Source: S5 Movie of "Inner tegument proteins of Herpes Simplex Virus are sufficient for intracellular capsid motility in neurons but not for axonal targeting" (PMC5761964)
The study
The authors infect cultured epithelial cells and dorsal root ganglion (DRG) neurons from adult mice with herpes simplex virus 1 (HSV-1), either the parental strain or mutants lacking pUL36, pUL37 or pUL20, and test what these viral proteins do in capsid movement and in capsid targeting to axons.

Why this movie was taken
It is the parental-strain recording in the neuron series, for comparison with the three mutants. A live DRG neuron cell body infected with HSV1(17+)Lox-CheVP26 is filmed 22 to 31 h after infection, at 37°C, by spinning disk microscopy at 20 images per second. The capsid protein VP26 carries mCherry, so the signal reports capsids. Left panel: mCherry channel, inverted (dark = more fluorescence), with a clock running from 0.00 to 44.90 s. Right panel: tracks of individual capsids found by automated tracking, drawn as coloured lines; the meaning of the colours is not stated. Nuclear capsid fluorescence was removed before tracking. No structures are labelled in the frames. Scale bar 5 µm.

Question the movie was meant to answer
How do parental-strain capsids move, if at all, within the cell body of a neuron?

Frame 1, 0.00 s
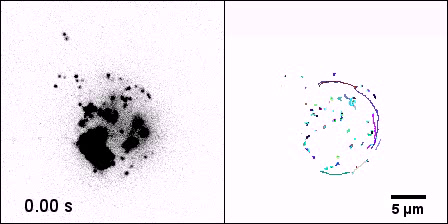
This is the cell body of a sensory neuron late in HSV-1 infection, when newly made virus is being assembled and exported. New capsids form in the nucleus, cross its envelope and enter the cytosol. From other work, they then recruit tegument proteins, including pUL36 and pUL37, ride microtubules using motors, and acquire an envelope at cytoplasmic membranes, either in the cell body or, as is still debated for HSV-1, further along the axon (PMC8402756). The recording tests whether capsids with the full parental protein set make such directed runs, as a reference for the mutants.

The neuron has already made abundant capsid protein: mCherry-VP26 fills several large, merged masses, probably mostly nuclear. They could be crowded capsids or aggregates of the tagged protein itself, which in other cells form late in infection and often hold no capsids (PMC3432071); no nuclear marker decides this. Smaller separate spots lie around them and toward the cell margin, fitting single capsids or small groups; VP26 alone cannot show whether they are enveloped. A few spots lie farther out, in an unidentified compartment.

One still frame shows no movement, but the tracks, apparently drawn for the whole recording, preview two behaviours. Most capsids stay confined to short paths, while a few follow smooth arcs several micrometres long around the periphery, suggesting motor transport along curved microtubules.

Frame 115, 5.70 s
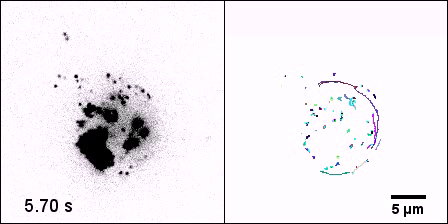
Capsids, or small groups of them, are being transported along the edge of the cell body in both senses at once. One VP26-positive spot leaves the border of the largest mass and travels about 3.5 µm along the lower margin, nearing a spot that has hardly moved. Its run is one-way but uneven: it slows to about 0.3 µm/s for some two and a half seconds, then speeds up to more than 1 µm/s. From about 4.1 s a fainter spot enters the upper margin and runs the opposite way round the rim, covering roughly 3 µm at about 2 µm/s and slipping just inside a stationary rim spot. A third spot appears beyond the upper rim spots at about 2 s, dims, then creeps back some 2.5 µm along their inner side, against the second.

The first two paths match arcs in the track map. Such persistent, stop-and-go movement past stationary neighbours fits motors on microtubules rather than diffusion or cell drift, with pauses perhaps from motor detachment or opposing motors. Microtubule polarity is unknown, so dynein and kinesin cannot be distinguished.

Most other spots only jiggle, and clusters in the upper cell body rearrange locally, so they are probably tethered, crowded or without active motors. The large masses stay nearly fixed.

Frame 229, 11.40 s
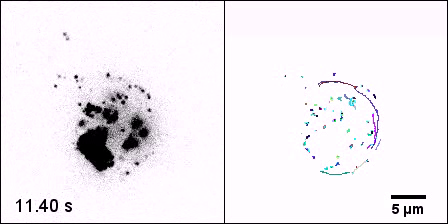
Transport continues on both margins. The capsid (or small capsid group) on the lower margin did not stop at its neighbour: it drew level at about 6.3 s, and a spot continued the same way, ending roughly 2 µm beyond. A swap with the resident cannot be excluded. A smaller spot just beyond disappears as the traveller reaches it, and the traveller is then somewhat brighter, so the two may have moved on together. The run is above 1 µm/s at first, then slows to about 0.2 µm/s without reversing; fewer engaged motors, opposing motors or crowding could explain this. The route runs onto the next straight track, so automated tracking probably split one journey.

On the upper margin, the fast spot runs on until about 6.6 s, then turns inward beside a rim spot and is lost near the upper group by about 7.2 s. From 7.8 s a spot emerges beside that rim spot, lingers, and between 10.0 and 11.4 s dashes about 3.8 µm inside the residents at 2.5 to 3 µm/s, stopping farther round the rim. This may be the same capsid, since the track map draws the arc and the long track as one line, but the gap and the faint counter-moving spot nearby leave its identity open.

Elsewhere, the masses and most spots barely move, so directed transport remains a minority behaviour.

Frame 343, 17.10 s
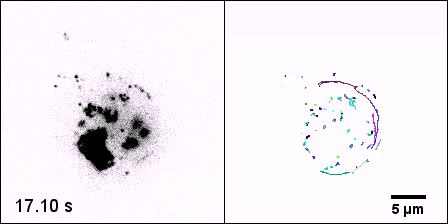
The capsid, or small capsid group, that had stopped farther round the margin is pausing between runs, not merely drifting into focus. It stays put until about 14.0 s, then travels roughly 5 µm in a little over two seconds along the margin, matching the long track. This is about 2.3 µm/s, faster than the lower traveller's roughly 0.2 to 1.3 µm/s. The abrupt restart suggests motors re-engaging a microtubule or being released from a tether or opposing motors. It is lost by about 16.6 s, probably because it left the focal plane.

The lower traveller creeps on, elongates near 13 s and dims. A compact spot then continues about 1 µm in the same sense from 14.6 to 16.2 s and settles beside another rim spot, while a blurred patch slides back and fades. A group of capsids may have come apart here, although a tilt out of focus could look similar.

The two travellers moved around the rim in opposite senses and end within about 1 µm of each other, so peripheral transport is bidirectional. Either both motor types work on capsids or microtubule polarity is mixed; VP26 cannot distinguish these, though in cell-free work single capsids can bind motors of both directions (PMC2900298).

The neighbouring rim spots and large masses stay nearly fixed, so motor activity is selective.

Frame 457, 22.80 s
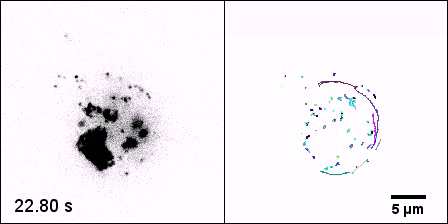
One of the waiting capsids (or small groups) on the rim now becomes a mover, so resting spots are not all permanently anchored. A spot that had held its place beside the first traveller's endpoint since the start of the recording leaves at about 18.5 s. It runs roughly 2 µm up the margin by 19.9 s, at about 1.6 µm/s, then waits beside the smaller masses. It goes against the sense of the last fast run, retracing part of the same stretch of rim, which again shows two-way traffic there. Motors switching on or a tether releasing could explain the sudden departure. No longer run occurs in these six seconds.

The first traveller is still present where it settled, as a weaker but persistent spot, so its journey ended in a stop rather than in loss from focus. The upper rim spots keep their spacing, and the large VP26 masses stay fixed.

A small group of capsids in the upper cell body loosens and regroups within about 1 µm, dimming in part, which fits the tangled track there. This is probably confined jostling, or brief motor pulls on capsids tethered to a shared structure such as a membrane, with some shifting out of focus.

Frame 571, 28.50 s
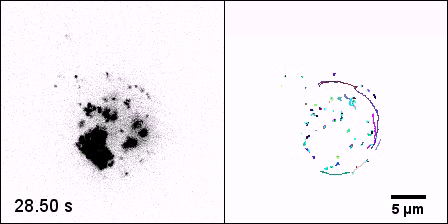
A capsid (or small group) reverses its earlier trip along the margin. The spot that had run up the rim and then waited, flickering faintly, beside the smaller masses brightens at about 26.6 s and travels back roughly 1.7 µm by 28.2 s, at about 1.2 µm/s, ending near where it set out. Its identity through the faint wait is probable rather than certain. Out and back over one stretch fits a capsid that can engage motors of opposite direction in turn, or that switches between microtubules of opposite polarity.

Just before 28 s another spot comes into view higher on the same margin, near the start of the long tracks, and begins to creep the same way; it may have moved into focus. A third appears briefly just outside the largest mass between about 24 and 25 s without a traceable path.

The small group in the upper cell body is still active. Its brighter part changes shape and shifts by roughly 0.5 to 1 µm, while the neighbouring spot weakens and gives way to fainter ones. Because the group stays together, these capsids probably share a tether, perhaps a membrane nudged by motors or by its surroundings. VP26 shows no envelope, so assembly there remains a guess, and focus changes may explain the dimming. The upper rim spots and large masses remain fixed.

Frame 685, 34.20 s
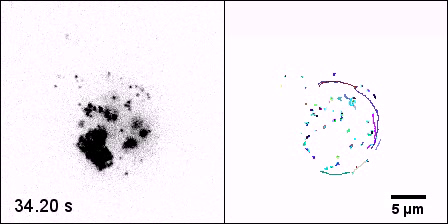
Two capsids (or small groups) are in transit along the rim together, in the same sense but at very different speeds. One enters the upper margin at about 30.4 s and runs some 6.5 µm by 34.1 s, passing just inside the resident spots. It averages about 2.3 µm/s, then slows to below 1 µm/s beside the rim spot where the earlier upper-margin traveller also lingered, without reversing. It repeats the upper arc and the start of the long track, so capsids separated by about 26 s probably used the same microtubule route, perhaps a bundle, and met the same local hindrance.

The other is the spot that came into view at about 28 s farther along the margin. It creeps steadily down past the smaller masses, covering about 2.5 µm in six seconds, some 0.4 µm/s. Its path fits the start of the inner of the two long tracks there. Persistent one-way creeping is too directed for confined diffusion, so it is probably motor-driven against drag, tethers or opposing motors.

The residents stay in place as the fast capsid passes, again favouring motor transport over cell drift. The masses remain fixed, and the upper cluster changes only slightly.

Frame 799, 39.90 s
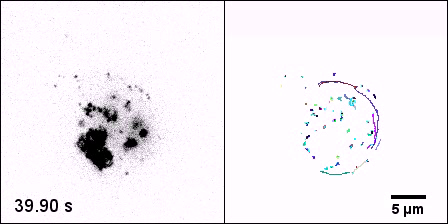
The slow capsid (or small group) on the margin switches to fast transport. After creeping past the smaller masses, it abruptly accelerates at about 34.3 s and covers some 3.5 µm in two seconds, about 1.8 µm/s, in the same sense. It curves inward below the smaller masses, matching the end of the inner long track, and is lost after about 36.4 s. The same cargo thus changes speed about fourfold without reversing, as if more motors engaged or an obstacle gave way.

The capsid that ran along the upper margin dims and is lost by about 35 s. From about 36.5 to 39 s a spot travels back the other way inside the upper rim spots, covering at least 2 µm at about 1 µm/s. It could be that capsid returning, or another coming into focus; either way, this stretch of rim carries traffic in both senses.

The resident rim capsids keep nearly the same places as travellers pass, so they are not visibly dragged along. They are probably anchored or lack engaged motors, although VP26 cannot tell these apart. The small upper group again reshapes within about 1 µm without dispersing, which fits capsids sharing a tether. The large masses remain fixed.

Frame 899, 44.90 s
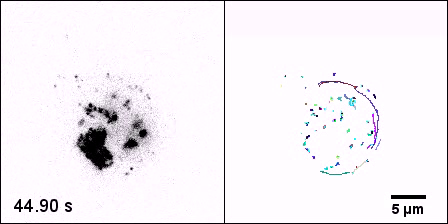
A further directed run is under way on the lower cell margin, along the first traveller's route. From about 41.5 s a faint VP26 spot comes away from the edge of the largest mass and moves along the margin, darkening as it goes. It draws level with the resident spot at about 43.8 s and a spot continues beyond it, having covered about 3.5 µm at roughly 1.1 µm/s when the movie ends. The resident's place remains occupied, so this was most likely a second pass-by, although a swap is again possible. The new spot lies beside the straight track, so that track may not belong to the first traveller alone.

In the cell interior, a lone spot that had sat between the masses all along drifts about 1 µm and fades out by 42 s, probably leaving the focal plane. The upper chain of capsids shifts only slightly and the large masses stay fixed, while the upper rim spots fade but keep their places.

Across the 45 s, most parental-strain capsids are confined, but a minority make fast, uneven runs around the margin in both senses, and some alternate between waiting and running. That fits intermittent microtubule transport, although neither motors nor microtubules are labelled.

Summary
Late in infection, this sensory neuron holds abundant HSV-1 capsid protein. VP26 marks large masses, probably nuclear capsid accumulations or aggregates of the tagged protein, and smaller spots that are probably single capsids or small groups. From other work, cytosolic capsids exposing inner tegument bind dynein and kinesin (PMC2900298).

Most spots here stayed confined, but directed runs recurred around the cell margin through much of the recording. On the lower margin, one capsid ran from the largest mass past a resident spot between 0 and about 16 s, at roughly 0.2 to 1.3 µm/s, then parked; another set out along the same route at about 41.5 s. In the opposite sense, a spot ran along the upper margin from 4.1 s and, probably as the same capsid, paused and ran again at 10.0 to 11.4 s and 14.0 to 16.2 s, at about 2 to 3 µm/s. A third capsid repeated the upper arc at 30.4 to 34.1 s. A fourth crept from about 28 s, then accelerated from 0.4 to 1.8 µm/s at 34.3 s. Shorter runs of about 2 µm filled some of the gaps, including a resident that left at 18.5 s and probably returned at 26.6 to 28.2 s. A small upper group reshaped locally throughout. The masses stayed fixed; the overall fading is probably photobleaching, not capsid loss.

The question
Parental-strain capsids do move within the cell body: a minority make fast, directed, uneven runs of about 2 to several micrometres along the margin, in both senses, while most jiggle in place. The movie answers this clearly for the existence of directed runs, which match the arcs in the track map. It answers only partly how they move. Microtubules, motors and envelopes are unlabelled, one focal plane of one cell is shown, and capsids leave focus. What pUL36, pUL37 and pUL20 contribute depends on the mutant movies: in those, one cell each, comparable long fast runs are seen without pUL20 but none is clear without pUL36 or pUL37.

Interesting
1. The clear runs follow the rim, and successive capsids reuse the same routes and slow at the same place. This could reflect a peripheral microtubule bundle, or simply large masses leaving little cytoplasm elsewhere. Confidence: fairly high for the pattern, low for the cause. Test: volumetric imaging with microtubule, EB3, nuclear and axon-base markers.

2. Waiting and running are switchable states. Travellers pass most residents without visibly moving them, yet one resident that had waited about 18 s ran some 2 µm, waited again and probably came back. Residents may be reversibly anchored or lack engaged motors. Confidence: high that a resident departed, moderate for the return because the spot was faint while waiting, low for the cause; swaps during passing are possible. Test: two-colour imaging of VP26 with a viral glycoprotein, pUL37 or motors, scoring movers against residents.

3. The upper group reshapes within about 1 µm without dispersing, perhaps because its capsids share a membrane tugged by motors. Confidence: moderate for the behaviour, as focus changes contribute; low for the membrane. Test: image Golgi or endosomal membranes with VP26, add nocodazole, then correlative electron microscopy.

